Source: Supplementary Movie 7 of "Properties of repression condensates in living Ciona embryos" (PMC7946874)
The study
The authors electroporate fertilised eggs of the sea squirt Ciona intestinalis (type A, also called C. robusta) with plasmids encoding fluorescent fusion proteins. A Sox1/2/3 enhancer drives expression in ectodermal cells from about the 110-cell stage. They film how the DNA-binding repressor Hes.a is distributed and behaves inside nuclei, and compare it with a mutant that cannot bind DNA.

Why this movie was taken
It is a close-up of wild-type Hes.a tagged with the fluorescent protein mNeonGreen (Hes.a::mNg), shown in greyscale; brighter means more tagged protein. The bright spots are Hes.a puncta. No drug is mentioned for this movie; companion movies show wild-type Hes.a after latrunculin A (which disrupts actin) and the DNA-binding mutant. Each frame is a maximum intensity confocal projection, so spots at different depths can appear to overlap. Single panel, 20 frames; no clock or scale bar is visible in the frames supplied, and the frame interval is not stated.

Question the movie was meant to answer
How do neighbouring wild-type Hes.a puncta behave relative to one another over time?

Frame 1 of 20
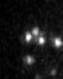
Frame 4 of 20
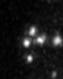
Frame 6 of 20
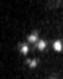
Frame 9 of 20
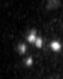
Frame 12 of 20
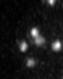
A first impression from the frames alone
Broad, dim episodes visit every main punctum at different times and are usually reversed. Seen: the spot beyond the trio is broad at frames 1-3 and 5-6; one pair member at 5 and 12; the other at 8 and 10; the third trio member at 9-10; the isolated punctum at 17 and 19-20. Neighbours are often compact in the same frame, and most episodes recompact within a frame or two. The notes treat these puncta mostly one by one; together they suggest a general two-state behaviour. Inference: Hes.a hubs may switch between closed and open states, perhaps with changing chromatin compaction or co-repressor occupancy, so repression at a locus might fluctuate. Asynchrony argues against global focus loss but not against individual depth motion.

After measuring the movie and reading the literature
Repressor spots briefly look broad; cause not settled
In one film of one sea squirt nucleus region, five spots of a gene-silencing protein each look broader and dimmer in some frames, but half of the frames first listed do not hold up, there is no sign of two distinct states, and slice-by-slice imaging of unchanging, jiggling spots could produce most of the effect, although no simulation matched it fully.

The tests that would settle the cause could not be run: no z-stacks, fixed nuclei imaged repeatedly, transcription reporter or small mutant puncta are available. What follows describes five puncta in one movie.

Some puncta do look broad and dim while neighbours look compact. The right pair member reaches 1.27 times its usual width at frame 12, the upper one 1.18 times at 10, and the isolated one 1.19-1.20 times at 17, 19 and 20. But only 7 of the 14 punctum-frames named by the first reader pass a broad-and-dim test. The lower punctum is ordinary at frames 1-3 and 5-6, and the left one at frame 9 mainly dims. Of 12 episodes, nine are seen to reverse, eight after a single frame; three run into the end of the movie.

Nothing suggests a switch. Width and peak are better described by one distribution than two, and one frame's width does not predict the next. Figure 6b puts frames about 1.1 s apart (inferred), while bleached puncta recover over 15-30 s, so rapid emptying and refilling is unlikely.

Are the changes real? They exceed residual-based noise in peak for 5 of 5 puncta and in width for 4 of 5. Constant simulated spots, scanned in few slices and jittering by about a pixel before maximum projection, come close in width and peak. Against that reading, none of six settings matched every statistic; the slice number and jitter are unknown; width does not follow inter-frame motion; and summed signal stays within 10% in 13 of 15 broad frames, as real spreading would give. A maximum projection is not a sum, so this last point cannot prove spreading either.

Controls are mixed. One unfused Hes.a punctum in latrunculin fluctuates similarly. Fibrillarin droplets fluctuate too, but width and peak oppose each other in only 1 of 5 tracks. Pre-bleach Hes.a puncta vary in width but less in peak. Large mutant droplets are steadier, as large objects would be. DNA binding therefore remains untested.

The paper prints two of the broad frames in Figure 6b without comment and measures no single-punctum width. Nearest known work is on short-lived activator hubs in fly embryos; Dorsal hub properties do not predict bursts.

Verdict: a visible fluctuation, half as described. Acquisition is the likeliest cause at about 60%, real continuous fluctuation about 32%, open and closed repression states about 3%.

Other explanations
1. Real, continuous shape fluctuation, about 32%. For: excess over residual noise in peak (5 of 5) and width (4 of 5); summed signal kept in 13 of 15 broad frames; width independent of inter-frame motion. Against: MIP sum is not conserved content; scanning plus jitter goes much of the way; near the resolution limit; fit-free variation smaller. Mechanism (chromatin, Groucho, tethering) untested.
2. Two-state open/closed hub, about 3%. Against: one-component distributions, no dwell time. With n=100 a weak second state could be missed. Any link to repression is untested. FRAP recovery is described as on the order of 15-30 s and the plot is near 0.4 at 30 s, so refilling from the nucleoplasm within about a second is unlikely.
3. Noise or fit error alone, about 5%: residual-based noise too small, but noise inside a large mutant droplet is greater (temporal sd 12-19, a check, includes misalignment) and noise of 30-40 raises width to 0.038-0.046 and peak to 0.08-0.10.
4. Global focus, lamp or drift as main cause: disfavoured by asynchrony; sums correlate positively in 9 of 10 pairs (up to 0.57), so a shared part exists. The stable mutant droplet (2.3% CV) is from another movie and excludes flicker there only.
5. Another punctum in depth: possible for the right member (sum rises with width, r 0.60) and not testable.

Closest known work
Nearest opened: PMC6307861 (passages, 32): Zelda and Bicoid hubs in fly embryos are highly dynamic and short-lived. Same: fluctuating nuclear hubs in a living embryo. Differs: activators, hub appearance and loss, light-sheet. What would be left as new is second-scale width change of persistent Hes repressor puncta, not established here. PMC13651869 (passages, 33): Dorsal hub enrichment and persistence follow binding kinetics and do not predict bursts. PMC7163299 (passages, 38): heterochromatin compaction has two states depending on a strong activator; not spontaneous second-scale switching. PMC7946874 (source; 14, 21): no width or peak analysis. PMC10191439 and PMC12859508 (abstract openings only, 27): condensate shape flicker measurement. No report of breathing Hes/Groucho puncta in 5 searches (26-29, 37), open-access titles and abstracts only.

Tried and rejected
Two-state mixture (12); frame-to-frame persistence (12); inter-frame motion as predictor of width (12); residual noise alone (16); drift without jitter (30); fully matching acquisition simulation (0 of 6). Discarded: a check control tracks outside movie 7 (lost puncta), post-bleach FRAP tracks in a check (one failed, the other noisy: width 0.135, peak 0.146, r -0.18), the contaminated early mutant alignment in a check. Correction to my first draft: fibrillarin is not uniformly positive (1 of 5 tracks negative), 'reproduces' was too strong for the simulation, and mutant stability does not exclude lamp flicker in movie 7. Pixel size uncertain: the Fig. 6b bar implies about 0.12 um per px, nearly a nucleus per panel, so widths stay in pixels.

